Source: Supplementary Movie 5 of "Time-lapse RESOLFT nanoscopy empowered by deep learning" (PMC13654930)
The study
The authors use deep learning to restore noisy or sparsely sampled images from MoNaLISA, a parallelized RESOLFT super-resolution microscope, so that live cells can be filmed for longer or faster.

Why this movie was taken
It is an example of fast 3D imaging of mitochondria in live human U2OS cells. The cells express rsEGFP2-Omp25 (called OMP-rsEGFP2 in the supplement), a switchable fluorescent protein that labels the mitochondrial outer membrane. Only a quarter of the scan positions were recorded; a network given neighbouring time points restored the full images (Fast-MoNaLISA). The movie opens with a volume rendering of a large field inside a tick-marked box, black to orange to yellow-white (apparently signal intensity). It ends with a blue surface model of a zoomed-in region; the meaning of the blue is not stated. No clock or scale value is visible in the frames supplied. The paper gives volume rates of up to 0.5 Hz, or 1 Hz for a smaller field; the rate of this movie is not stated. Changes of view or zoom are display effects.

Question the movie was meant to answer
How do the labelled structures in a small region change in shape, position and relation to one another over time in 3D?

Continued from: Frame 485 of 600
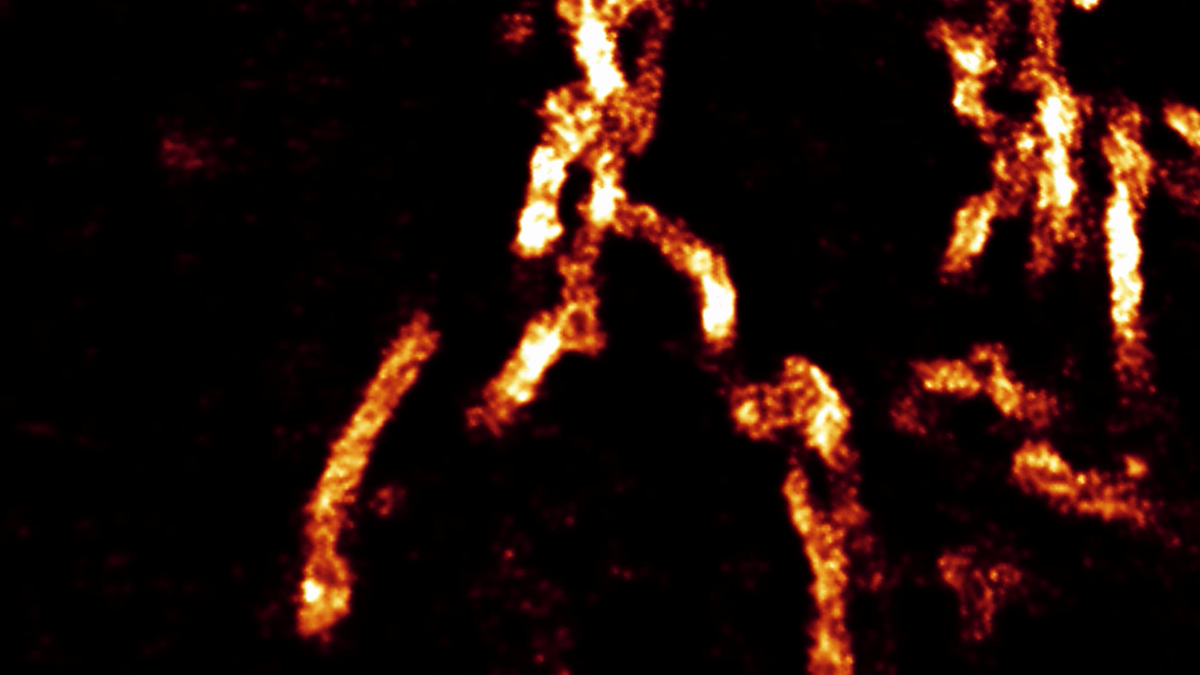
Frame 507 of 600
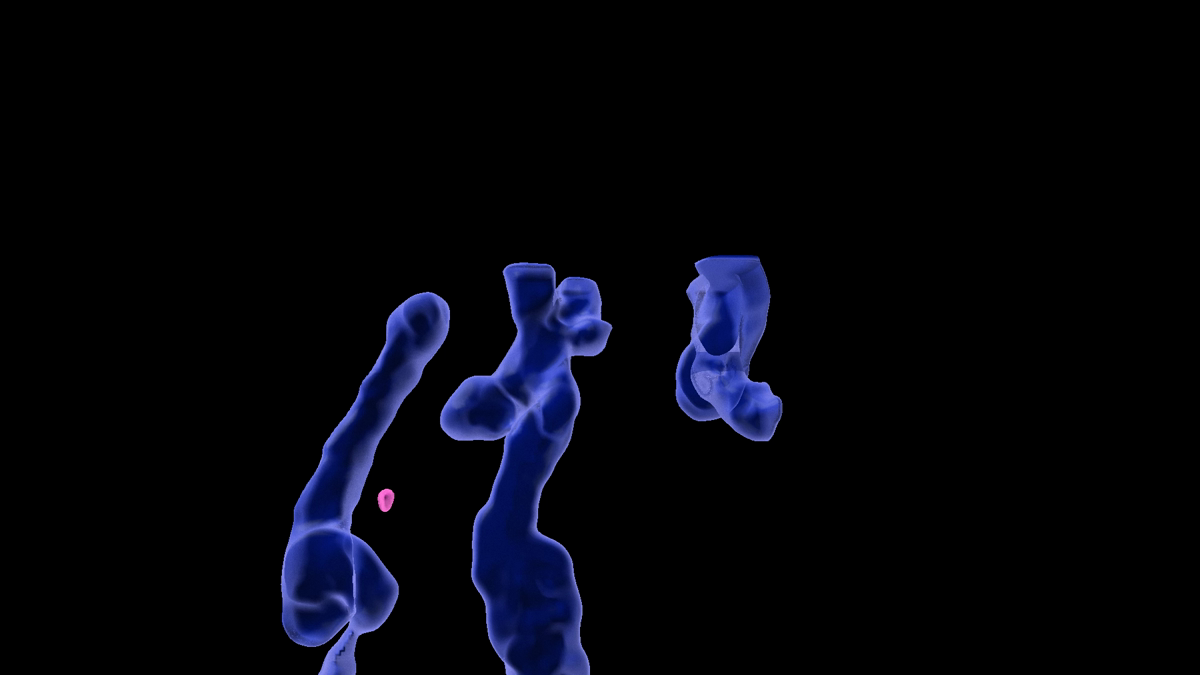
The mitochondria do not visibly change while the intensity view is held, so that stillness says nothing about their mobility. When the surface model returns, the highlighted body sits exactly where the faint rsEGFP2-Omp25 punctum lay, with clear space between it and the lone mitochondrion, so both most likely show one moment, later than the last model. Since that model the body has come slightly closer to the lone mitochondrion and its outlined area has fallen to less than half, which may reflect weaker signal at the surface cutoff more than a real loss of membrane. The match supports a real, separate membrane body, though a dim tether or a fission fragment rather than a vesicle remains possible.

The free body beside the bent mitochondrion has gone from this model and is absent from the intensity view, which therefore cannot test the earlier sighting. It was seen in three successive models, so a single-moment artefact is less likely; it may have been taken back, dimmed or drifted away. The bent mitochondrion ends in a foot where the intensity view shows only faint signal toward its neighbour; the surface may have welded a close contact.

The coil's second lobe is missing from the intensity view, so it probably lies at another depth, fitting a fold or an adjoining organelle. The limb meets the strand at a crease with no clear opening, so my use of that opening to support a branch was too strong.

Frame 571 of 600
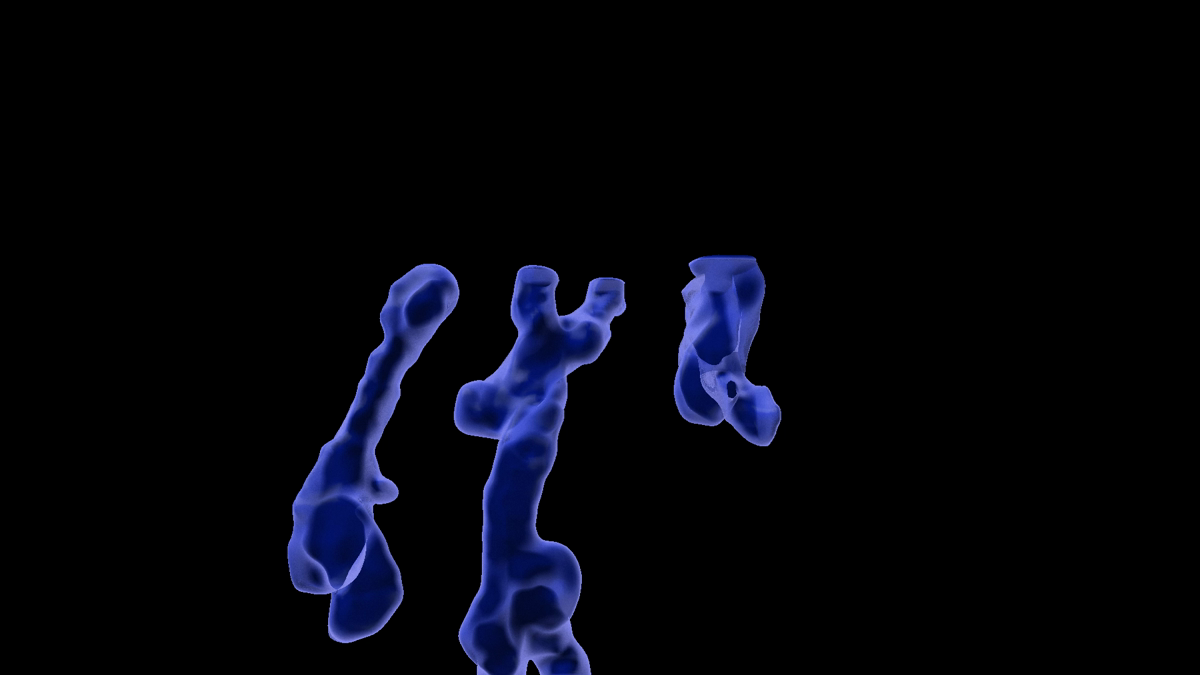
The small body in the gap appears to join the lone mitochondrion. It disappears from the cytoplasm as a short-necked knob forms at almost the same place on the mitochondrion's facing side, just above the coil, and the knob later flattens onto the wall. This repeats the earlier apparent uptake and fits the authors' vesicle budding-in. Mitofusin-driven fusion is possible, but tight docking would look the same, and a new side bud could form if the free body drifted out of the volume.

The coil's thin tail also comes away: the coil ends bluntly, and a pointed body is briefly highlighted below, probably the tail's severed end. The movie's opening frame shows this same arrangement, with a blunt coil, a facing knob and a forked strand, so it comes from the end of the recording. There the gap below the coil holds only very faint signal, which supports the detachment, though a dim link is possible. In COS-7 cells, pulled-out tails can be cut in this way (PMC10998583). The far junction and looped knot were therefore present early and lost later. The highlight marks only some free bodies, as the larger unconnected oval stayed unmarked.

The lone mitochondrion's shaft thins and becomes uneven behind a swollen tip without breaking, perhaps stretched by motors. The bundle's upper arms open into a clear Y, and the long strand's lower end shows two legs, which the opening frame shows as a fork.

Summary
The U2OS cell keeps its mitochondria as a branched tubular network with separate rods and small bodies; rsEGFP2-Omp25 traces their outer-membrane envelopes. In cells generally, fusion, fission and motor pulling remodel such networks. Times are frame numbers, since no clock is shown.

The display is not in time order. Frame 1 matches the last surface model, so it shows the end of the recording; frames 2–172 hold one early time point from changing angles and reveal architecture, not rest. Comparing the two, many tubules rearranged: a far curved mitochondrion lost its junction with a neighbour and a looped knot opened, while the large label-free spaces persisted.

The cropped region then steps through fourteen surface models (173–600). By 220 the short limb had apparently shed a small body, matched by a faint punctum in the intensity view. At 309 that body was gone and a spur had formed on the lone mitochondrion. From 373 to 437 another body left that mitochondrion's coil, and by 533 it seemed to join as a knob, while the coil's tail came away. The lone mitochondrion lengthened and thinned, and the limb shortened, then extended outward with its base still joined to the bundle.

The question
The movie answers this partly. It shows shape and position well: the lone mitochondrion bends, straightens and thins, and the limb retracts and extends on a fixed base. Relations also change, as small bodies separate (220, 394) and apparently join (309, 533). The authors describe two mitochondria-derived vesicles budding out and fusing with another mitochondrion. The first sequence fits well; the second body is first seen at the coil of the mitochondrion it later joins, so its source is less clear. The intensity views support both free bodies being real.

It does not prove fusion or fission. An outer-membrane label cannot show inner-membrane or matrix continuity, the surface cutoff can weld contacts or hide thin tethers, and focus or depth could mimic some appearances. The interval between models is not stated, so speeds cannot be given.

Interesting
First, small bodies apparently leave one membrane and join a mitochondrion (173–309, 373–533). Mitochondria-derived vesicles are usually described as 70–150 nm carriers bound for lysosomes or peroxisomes (PMC9189329), so delivery to a mitochondrion would be local exchange instead of disposal. I am fairly sure of separation, less of uptake. Photoactivating the limb's matrix, with an inner-membrane marker, would test transfer; mitofusin loss should reduce it if fusion is responsible.

Second, the lone mitochondrion's shaft thins behind a swollen tip without breaking, while its tail detaches at a narrow neck (507–533); frame 1 shows the resulting gap in the intensity signal. In COS-7 cells, pulling force drives such tail fission with DRP1 and ER (PMC10998583). I am fairly sure of the shapes, unsure of the cause. Imaging DRP1, ER and microtubules, and acutely inhibiting motors, would help.

Third, outer-membrane signal is uneven, with a compact bright patch on the lone mitochondrion (149–153) where the surface looks broad or folded; the coil is also brightest in frame 1. Folding or an overlying body seems likelier than Omp25 clustering; confidence is modest. A second outer-membrane marker or correlative electron microscopy would distinguish these.

